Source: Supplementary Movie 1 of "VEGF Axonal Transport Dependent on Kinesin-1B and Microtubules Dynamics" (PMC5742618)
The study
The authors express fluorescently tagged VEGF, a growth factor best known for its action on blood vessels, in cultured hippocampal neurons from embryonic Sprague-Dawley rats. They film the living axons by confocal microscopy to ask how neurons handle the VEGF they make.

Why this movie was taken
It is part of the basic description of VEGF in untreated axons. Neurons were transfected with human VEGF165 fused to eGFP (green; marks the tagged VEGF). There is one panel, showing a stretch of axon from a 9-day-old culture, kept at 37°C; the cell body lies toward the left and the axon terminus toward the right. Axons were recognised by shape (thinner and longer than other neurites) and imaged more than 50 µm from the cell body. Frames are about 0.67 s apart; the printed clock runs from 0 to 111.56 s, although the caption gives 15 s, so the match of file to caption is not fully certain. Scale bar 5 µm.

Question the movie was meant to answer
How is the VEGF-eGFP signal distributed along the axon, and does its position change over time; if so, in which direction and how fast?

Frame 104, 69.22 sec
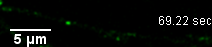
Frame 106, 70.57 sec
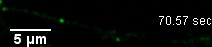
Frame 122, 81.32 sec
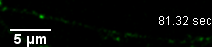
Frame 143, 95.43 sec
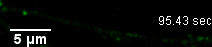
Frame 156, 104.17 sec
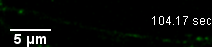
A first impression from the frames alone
Two VEGF carriers cross the same 5.5 µm of axon within about 45 s at roughly sixfold different speeds. Seen: after frame 96 the dimmer second punctum runs from its parking place to the edge at about 1 µm/s. The bright carrier enters the same stretch at about 73 s and needs roughly 34 s to cross it, about 0.16 µm/s on average, although it had just been running at nearly 0.9 µm/s in the adjoining stretch. Known: retrograde speed depends on engaged dyneins, opposing kinesin, drag and the microtubule used. Inference: fixed obstacles along the axon cannot alone set the pace, and the bright carrier seems to enter a lasting slow state of its own (motor engagement, tether or larger bulk in a thin axon). The notes compare the two carriers at one resident spot only; the whole-stretch comparison is a natural experiment. Different microtubules inside one axon remain an alternative, so this is not proof of a cargo-specific state.

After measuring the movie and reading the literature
Two VEGF carriers, same axon stretch, different speeds
In one filmed axon a dim packet of tagged VEGF crosses about 5.4 µm in 5 s while a brighter packet that enters the same stretch about 10 s later takes 33 s; this single pair is real, but it looks like ordinary stop-and-go axonal transport and its cause was not tested.

VEGF made by a neuron rides along the axon in small carriers. The first reader noticed two of them using the same piece of axon at very different speeds and suggested that the brighter one had entered a slow state of its own. No motor or microtubule is labelled here, so the cause could not be tested.

The observation holds, for one pair in one axon. On a shared coordinate the dim punctum crosses 5.4 µm in 5.2 s (1.04 µm/s) and the bright one in 33.5 s (0.16 µm/s), a ratio of 6.5 that holds in both sub-stretches. The dim run is found in 8 of 8 frames, fits a line to 0.10 µm, and no other start time gives a comparable diagonal.

The interpretation must be narrowed. Fixed obstacles alone did not set the pace. But 'a lasting slow state entered here' goes too far. The bright carrier was slow for most of the film (median 0.18 µm/s), with one short burst. It braked before the shared stretch, nearly stopped, then left at about 0.4 µm/s. Time is confounded with carrier: both set off within about two frames and were fast together. A small sideways offset permits a different track but is uneven and below resolution, and the drift checks disagree.

Of two other movies opened, one repeats the pattern. In Video 4 a bright carrier takes about 85 s over a stretch that a dimmer one crosses in about 6 frames; these values are read by eye. The same movie also speaks against a pure carrier effect: two carriers cross another stretch at 0.15 and 0.21 µm/s and dwell within about 0.4 µm of each other, and one bright carrier moves fast between pauses. Video 2 has fast and slow carriers, but no matched pair was measured.

The source paper has already drawn these tracks: Fig. 2D shows both lines as measured segments. Its text reports a wide velocity range without comparing the two. It also finds retrograde carriers with kinesin-1B slow, 0.10 against 0.48 µm/s overall, an untested lead.

Elsewhere, mixed retrograde speeds and pauses of growth-factor carriers are documented, as is pausing or passing by different vesicles at one site. One paper argues that endosome speed in axons does not report dynein number.

Conclusion: a real, well-measured and ordinary case. Carrier and place both seem to matter; the mechanism is untested.

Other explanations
1. Different microtubule or lane in one axon (0.15 as main cause): for, small lateral offset in mid-stretch; against, offset is under resolution, uneven along the stretch, and drift checks disagree.
2. Larger cargo with drag or steric hindrance (0.1 as main cause): for, brighter; against, brightness is VEGF-eGFP load and not diameter, spot width is near the optical limit (sigma about 1.4 px), the same carrier reaches 0.85 µm/s, a bright carrier in Video 4 is fast between pauses, and PMC4674899 finds a low-viscous-load regime for axonal endosomes.
3. Axon-wide change with time (0.07): for, both carriers start within about 2 frames and are fast together, so time and carrier are confounded in this movie and cannot be separated here; against, slow and fast carriers coexist in Videos 2 and 4, other axons.
4. Fixed local obstacles alone (0.02): the dim run at steady speed rules them out as sole cause; places still seem to add pauses.
5. Flickering residents or two bundled neurites (0.05): the diagonal is unique, but two closely bundled neurites cannot be excluded; a lower neurite or branch meets the axon near x 100 px and the bright carrier dips about 5 px into it.

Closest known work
Nearest: PMC5742618 itself (opened): plots both tracks in Fig. 2D; lacks the pairwise reading. What is left as new is only that numerical comparison of one pair.
PMC9008462 (opened, passages): single BDNF-quantum-dot retrograde carriers in DRG axons show heterogeneous speeds and pauses, with dependence on axonal region; same kind of heterogeneity, other cargo and neuron.
PMC4674899 (opened, passages): retrograde endosome runs in DRG axons from 0.25 to 5 µm/s; says velocity is not a viable measure of the number of active dyneins.
PMC7873188 (opened, passages): some synaptic-vesicle precursors pause and others traverse the same microtubule-end site; same idea for pauses, not sustained speed.
PMC5482975 (opened, passages): vesicles larger than microtubule separation pause at intersections; size-dependent, not shown for these axons.
No paper found in the searches makes this exact comparison for VEGF; the searches cover titles and abstracts only.

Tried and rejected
Chain of flickering residents: rejected by the frame fits and the diagonal search. Stage drift as the cause of the speed gap: drift is about 1 px or less against 44 px travelled. Dimming of the bright spot at frames 151-157 as biology: not claimed, since left and middle residents fade too while right-hand ones do not. Movie 4's two similar runs as a looped file: best frame match is between neighbours. First Video 4 kymograph partly followed the printed label and was redone. My first draft counted Video 2 as a repeat and said the bright carriers were all slow; both withdrawn, because the measured runs there do not share a stretch and direction and Video 4 has a bright carrier that is fast between pauses. Video 2 runs were hand-seeded, so slow dim ones may be under-counted.

